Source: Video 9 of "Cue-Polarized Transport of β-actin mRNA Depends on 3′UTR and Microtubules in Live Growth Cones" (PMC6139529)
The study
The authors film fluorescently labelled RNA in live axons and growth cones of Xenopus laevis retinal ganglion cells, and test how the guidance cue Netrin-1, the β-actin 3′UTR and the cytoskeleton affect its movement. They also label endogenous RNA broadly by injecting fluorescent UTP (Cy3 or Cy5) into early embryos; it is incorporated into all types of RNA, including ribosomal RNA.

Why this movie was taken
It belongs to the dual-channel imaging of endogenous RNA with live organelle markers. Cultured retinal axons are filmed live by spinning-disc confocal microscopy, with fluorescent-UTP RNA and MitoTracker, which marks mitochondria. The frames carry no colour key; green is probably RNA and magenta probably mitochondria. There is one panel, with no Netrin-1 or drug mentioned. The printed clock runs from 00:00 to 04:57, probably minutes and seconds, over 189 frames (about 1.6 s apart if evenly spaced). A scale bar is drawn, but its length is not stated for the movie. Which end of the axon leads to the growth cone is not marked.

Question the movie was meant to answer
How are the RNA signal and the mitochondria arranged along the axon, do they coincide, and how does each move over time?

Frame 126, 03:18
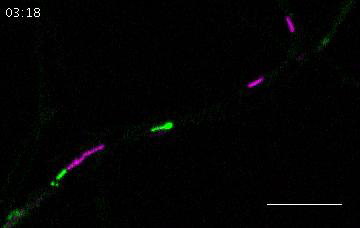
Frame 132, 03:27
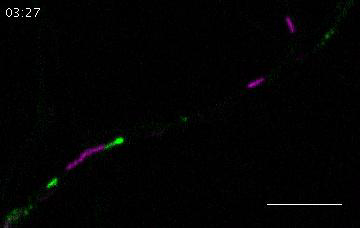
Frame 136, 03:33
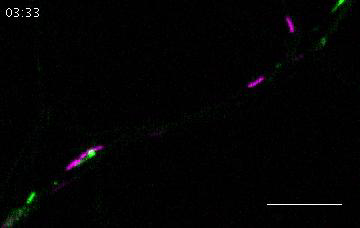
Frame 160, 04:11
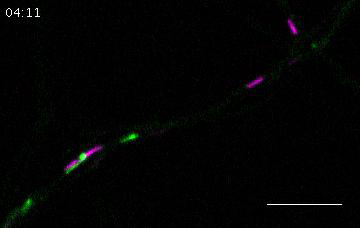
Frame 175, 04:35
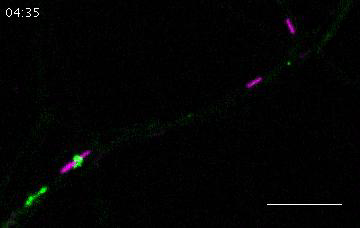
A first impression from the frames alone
A dim, previously unreported mitochondrion seems to leave the RNA-rich end and pass alongside the bright rods. Seen: a faint MitoTracker streak lies at the RNA-rich edge around 03:18-03:27. It appears ahead of the joined rods at 03:33, beside their lower flank at 03:40 and 03:57, and a faint spot remains near their rear from about 04:11. The notes treat mitochondria as nearly static and never mention this object. Inference: if it is one object, it is a mobile, dim mitochondrion moving opposite to the large RNA bodies and overtaking anchored bright ones on another track. Its identity between sampled frames is uncertain.

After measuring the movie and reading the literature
A faint mitochondrion slides past brighter, slow ones
In a bundle of frog eye-nerve fibres, one faint object, almost certainly a mitochondrion, creeps out of a crowded area, moves past brighter mitochondria along a separate thin strand and stops, which is ordinary mitochondrial traffic.

Three things cannot be tested in this movie: which colour is which (no key), which way the axon points, and why the streak is dim. All that follows concerns one object making one passage.

The first reader saw a faint MitoTracker streak leave an RNA-rich area and pass bright mitochondria. The pixels bear this out. One dim magenta rod, about a tenth as bright as its neighbours, leaves the crowded lower-left region around frames 122-126, runs steadily through frame 142, pauses beside the joined rods, steps on and parks from about frame 153. It is not noise: signal on its path is 8.4 grey levels, against at most 1.0 for the same path at 46 other times, and almost nothing 5 pixels aside. It is not RNA spill in its clearest frames, 136-139, which have no green excess; frames 140-152 do carry some, probably from the RNA body on the rods. Identity before frame 124 and across a 10-12 pixel jump at frame 152 is inferred.

The likeliest explanation is an ordinary mobile mitochondrion. Assuming a 10-um bar it moves at about 0.36 um/s; the paper gives mitochondria up to 1 um/s. A caution is that every keyed MitoTracker panel I saw uses green for mitochondria. I read this movie the other way because its green bodies behave like the RNA worms described.

The stronger claim, overtaking anchored mitochondria on another track, is not shown within one axon. Averaging green over frames 1-85, before the streak passes, reveals a thin separate strand on its route: a distinct ridge at 3 of 5 positions, a shoulder at a fourth, merged with the shaft at the start. So the streak probably runs in a different neurite or a side branch. The bright rods also drift the other way.

Elsewhere, moving mitochondria are routine in Movie 10: about eight moving tracks by eye, of which one, near frames 130-158, appears to cross two bright stationary ones (identity at the crossings not resolved). Movie 2 is mostly stationary, with one weak example.

The paper does not mention this object but says mitochondria move, more slowly than worms. Smaller moving mitochondria passing stationary ones are described in Drosophila axons, and back-and-forth movement in Xenopus retinal axons in vivo by the same laboratory. The observation is real, and corrects any impression that all mitochondria here are static. The biology is known, and no cause or mechanism is claimed.

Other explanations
1) Unconnected noise or compression patches: excluded by offset and 46-shift controls, <1%.
2) RNA bleed-through: excluded at frames 136-139, ~1%.
3) Static out-of-focus mitochondrion: excluded for frames 126-152; true only afterwards.
4) Two objects handed over before ~f124 or at the f151-152 step: continuous from 130 to 144, unresolved at both ends, ~10%.
5) Channel colours reversed, so the streak is an RNA worm: ~10%; the keyed figures' colours favour it, the behaviour of the green bodies speaks against it.
6) Same axon, another microtubule track: ~20%. The separate strand speaks against it over most of the route, but the strand merges with the main shaft at its lower end and could be a branch of the same axon.

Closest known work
Nearest opened: PMC4705540, Drosophila larval axons: moving and stationary mitochondria, moving ones smaller, some passing by, some fusing. Same: a small moving one beside stationary ones. Differs: species; here probably a separate strand and no fusion of the streak shown. Nothing is left as new beyond one more example in Xenopus retinal axons.
PMC5563073 (opened): Xenopus RGC axons in vivo, mitochondria move back and forth and RNA granules stop on them.
PMC6333918 (opened): Xenopus RGC axons, mitochondrial transport measured.
PMC9983700 (abstract only) rat RGC mitochondrial motility; PMC6751374 (abstract only) zebrafish retinal axons.

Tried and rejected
Tested noise (offsets, time reversal, 46 time shifts), RNA bleed-through, a static object, and whether the strand was drawn by the streak itself (no: it is there in frames 1-85). Drift is at most about 3.6 px at the sampled frames, against ~85 px of travel. The first time-shift control overlapped the true track and was repeated. The first Movie 2 kymograph was swamped by its drawn outline, redone masked. A mistyped id returned an unrelated paper, not used. Claim dropped: that Movie 10 shows several dim mitochondria passing bright ones; only one crossing could be picked out.

